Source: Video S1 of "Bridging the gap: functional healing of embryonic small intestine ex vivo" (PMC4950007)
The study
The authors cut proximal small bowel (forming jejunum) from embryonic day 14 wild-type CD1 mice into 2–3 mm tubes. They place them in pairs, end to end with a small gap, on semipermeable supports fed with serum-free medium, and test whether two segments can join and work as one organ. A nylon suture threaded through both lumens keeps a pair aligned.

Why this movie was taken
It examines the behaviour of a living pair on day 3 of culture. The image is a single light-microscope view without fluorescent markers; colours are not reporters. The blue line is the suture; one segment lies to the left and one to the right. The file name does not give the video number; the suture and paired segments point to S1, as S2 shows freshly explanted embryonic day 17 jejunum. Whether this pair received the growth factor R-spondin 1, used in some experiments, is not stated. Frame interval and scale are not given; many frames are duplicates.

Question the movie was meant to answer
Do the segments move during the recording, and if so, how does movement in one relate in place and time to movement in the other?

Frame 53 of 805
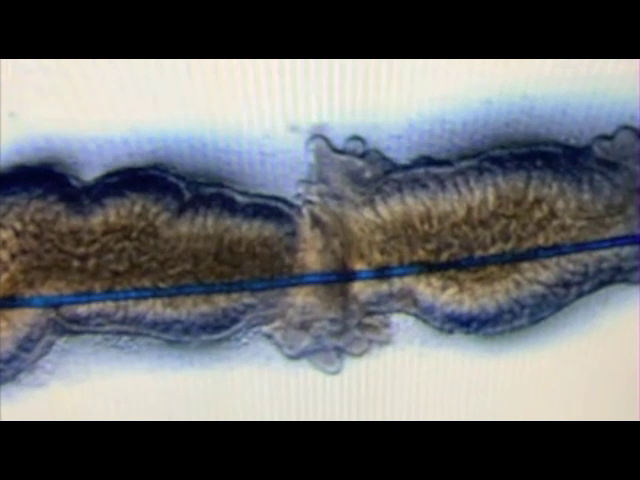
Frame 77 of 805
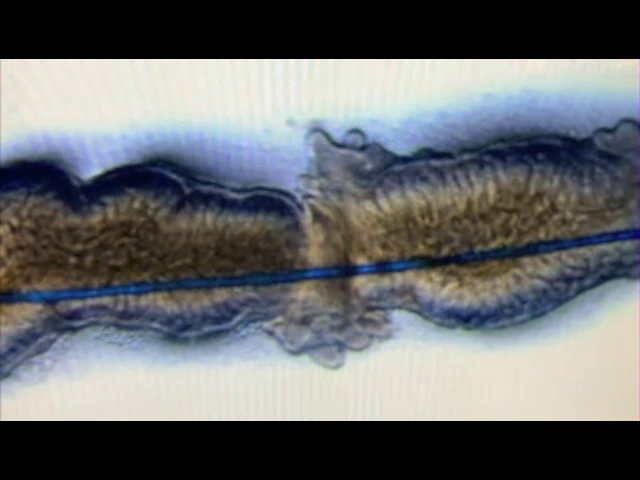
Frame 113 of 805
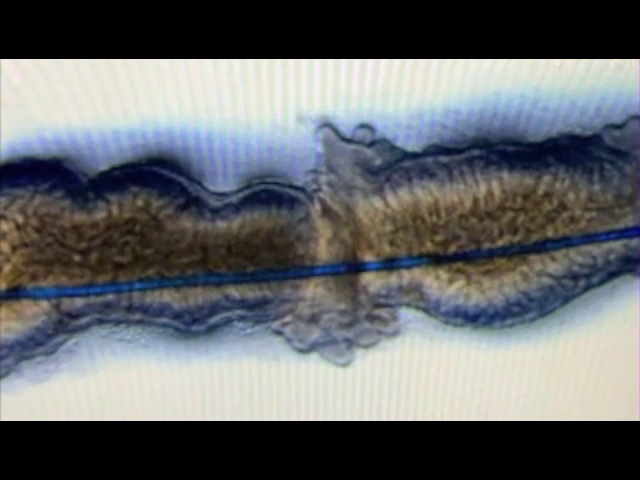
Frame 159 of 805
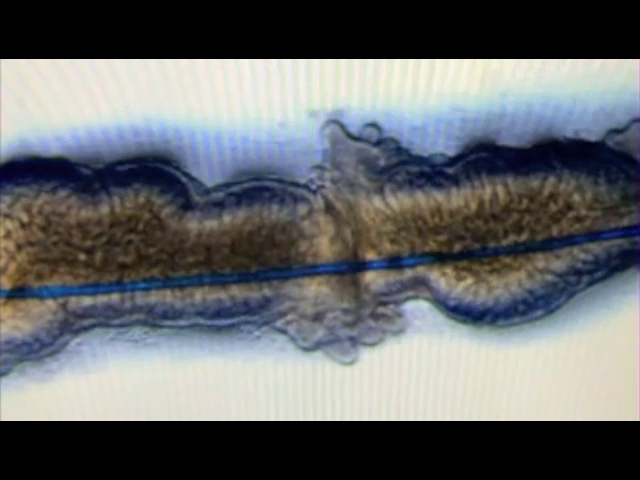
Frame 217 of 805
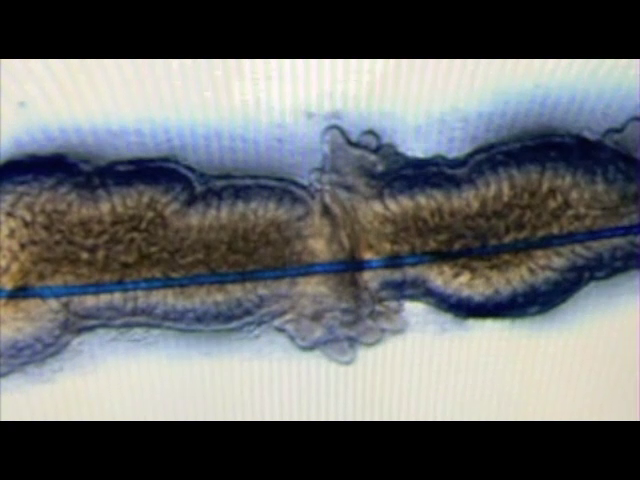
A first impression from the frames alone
The cleft is deepest when the band is at the cut end, and shallower when the band is midway, whichever way the band travels. Near 53-77, 391-393 and 743 the cleft is sharp while the wall beside the collar is drawn in. Near 138-161, 437-460 and 667-690 the cleft is shallow and the trough or step lies between. The third band travels the opposite way, yet the pairing persists. This is unlike a single pulse passing sites in order. It resembles two sites alternating with the stretch between them, as in a segmentation-like pattern, or luminal contents being pushed from the middle to the ends and back. The notes treat the cleft and the band as separate events and do not remark on this fixed relation.

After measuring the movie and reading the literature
Cleft and cut end contract together, loosely
In three contraction cycles of one cultured piece of embryonic mouse gut, a fold and the cut end drew in at about the same time and the stretch between them at other times, but the timing was not fixed, and contraction bands ran along the stretch in both directions as embryonic gut waves are known to do.

The refuting condition comes first. The reader said the idea fails if the cleft deepens while the middle trough is deepest. That happens in one of three cycles: at frame 701 the middle is at its peak and the cleft, already about 0.6 of its range, is deepening fast (pictures).

What holds is looser. I measured upper-wall height above the suture at four thresholds. In three of three cycles the cleft and the cut end draw in within 36 frames of each other, in a cycle of about 334 frames. Their heights correlate at 0.70-0.77 (surrogate p 0.009-0.017), although the pair was chosen by eye. The middle's opposition to the cleft is not significant (r -0.20 to -0.37, p 0.08-0.18). The middle lags the cleft by 0.20 and 0.35 cycle and then leads by 0.14, and the end's lead over the cleft changes sign.

The bands travel. Between cut end and middle a band moves in three of three cycles at every threshold, leftward in the first two and rightward in the third. That argues against fixed alternating sites, since segmentation means stationary or very short-range contractions. It does not fully explain the cleft: a front linking the cleft to the middle appears in one of three cycles only. I therefore withdraw the neat account of waves converging on and then leaving the middle. Multi-site travelling waves with loose timing remain most likely (0.60), with independent rhythms aligned by chance as the main rival.

The wall between bulges outward by 4-7 px when its neighbours contract, and the ends by about 7 px when the middle contracts. Displaced contents or tissue could do this; pressure was not measured. Wall darkening does not identify active contraction here: it follows inward movement at the cleft and end, but also in the bulging lobe, and not in the middle.

In the other movie two regions near opposite ends drift from +58 to -46 frames of lag in seven beats. Regions can look paired for a few beats without being locked. It has no matching cleft, so it is an analogue only.

The source paper reports waves crossing the join. Figure 2A-D marks the mid-stretch trough, with the cleft outside the crop and no timing plotted. Its supplementary figures were not available. The nearest paper I opened describes two-way waves from random points in mouse E14.5 midgut cultured two days; chick work shows colliding waves.

Verdict: a real but loose near-synchrony in one explant, described too strictly, and of a known kind.

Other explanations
1. Independent local rhythms at cleft and end, aligned by chance over three cycles. For: lag sign changes; two regions drift through synchrony in the other movie; no cleft-mid front in 2 of 3 cycles. Against: p=0.009-0.017 for cleft-end synchrony, uncorrected for selection. Overlaps the best explanation; 0.15 on its own.
2. Segmentation-like alternation of fixed sites. For: the cleft stays in one place and is near-phase with the end 3 of 3 times. Against: bands travel on the end side in 3 of 3, mid phase is +0.20, +0.35, -0.14, never a half-cycle. 0.10.
3. Luminal contents pushed between middle and ends. For: reciprocal bulging of 4-8 px; luminal continuity shown by dextran in most aligned pairs, not in this pair. Against: mid and ends heights correlate only -0.16 and total height is not constant (SD 2.6 px). No pressure test. As main cause 0.08; as a passive contributor likely.
4. Mechanical buckling of a pre-existing fold or collar movement. For: collar parts shift relative to each other by several px. Against: the cleft bottom itself moves towards the suture and its wall darkens as it does (r intensity-height 0.90). But darkening is not specific: it is 0.80 in the bulging lobe, 0.79 at the end and 0.03 in the mid trough, where an active contraction should also darken. 0.07.

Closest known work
Nearest: PMC11458798 (opened, passages): mouse midgut at E14.5 cultured two days; calcium waves start at random points and travel both ways with contraction. Same tissue and nearly the same age; differs in calcium imaging and no fold or paired-site timing in the passages read.
PMC5319669 (opened): chick gut; opposite waves annihilate, origins send waves both ways.
PMC8874353 (opened): most chick midgut waves bidirectional to E12.
PMC11903454 (opened): chick caecum with origins at both endpoints and a quieter middle.
PMC9465477 (opened): model of preferred, drifting wave origins.
PMC3989585 (opened): segmentation defined as stationary or very short-distance contractions.
PMC7494877 (not opened; search opening only): coupled intestinal oscillators losing synchrony.
What is left as new: only the local description that a fold and a cut end drew in near-synchrony in 3 of 3 cycles of one explant, with end-side bands reversing direction in the third.

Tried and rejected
Background speck for drift: median match 0.40, unusable. Gradient-path tracing hopped between wall edges (numbers not used). First-edge tracing had gaps. Left lower wall too faint, so the result rests on the upper wall only. First upper-wall trace in the other movie hopped, replaced by cross-correlation. Cleft-to-mid wave in cycles 1 and 3: tested and not found. Wall darkness as a marker of active contraction: tested and not specific. Frame interval is not given, so speeds stay in px per frame.

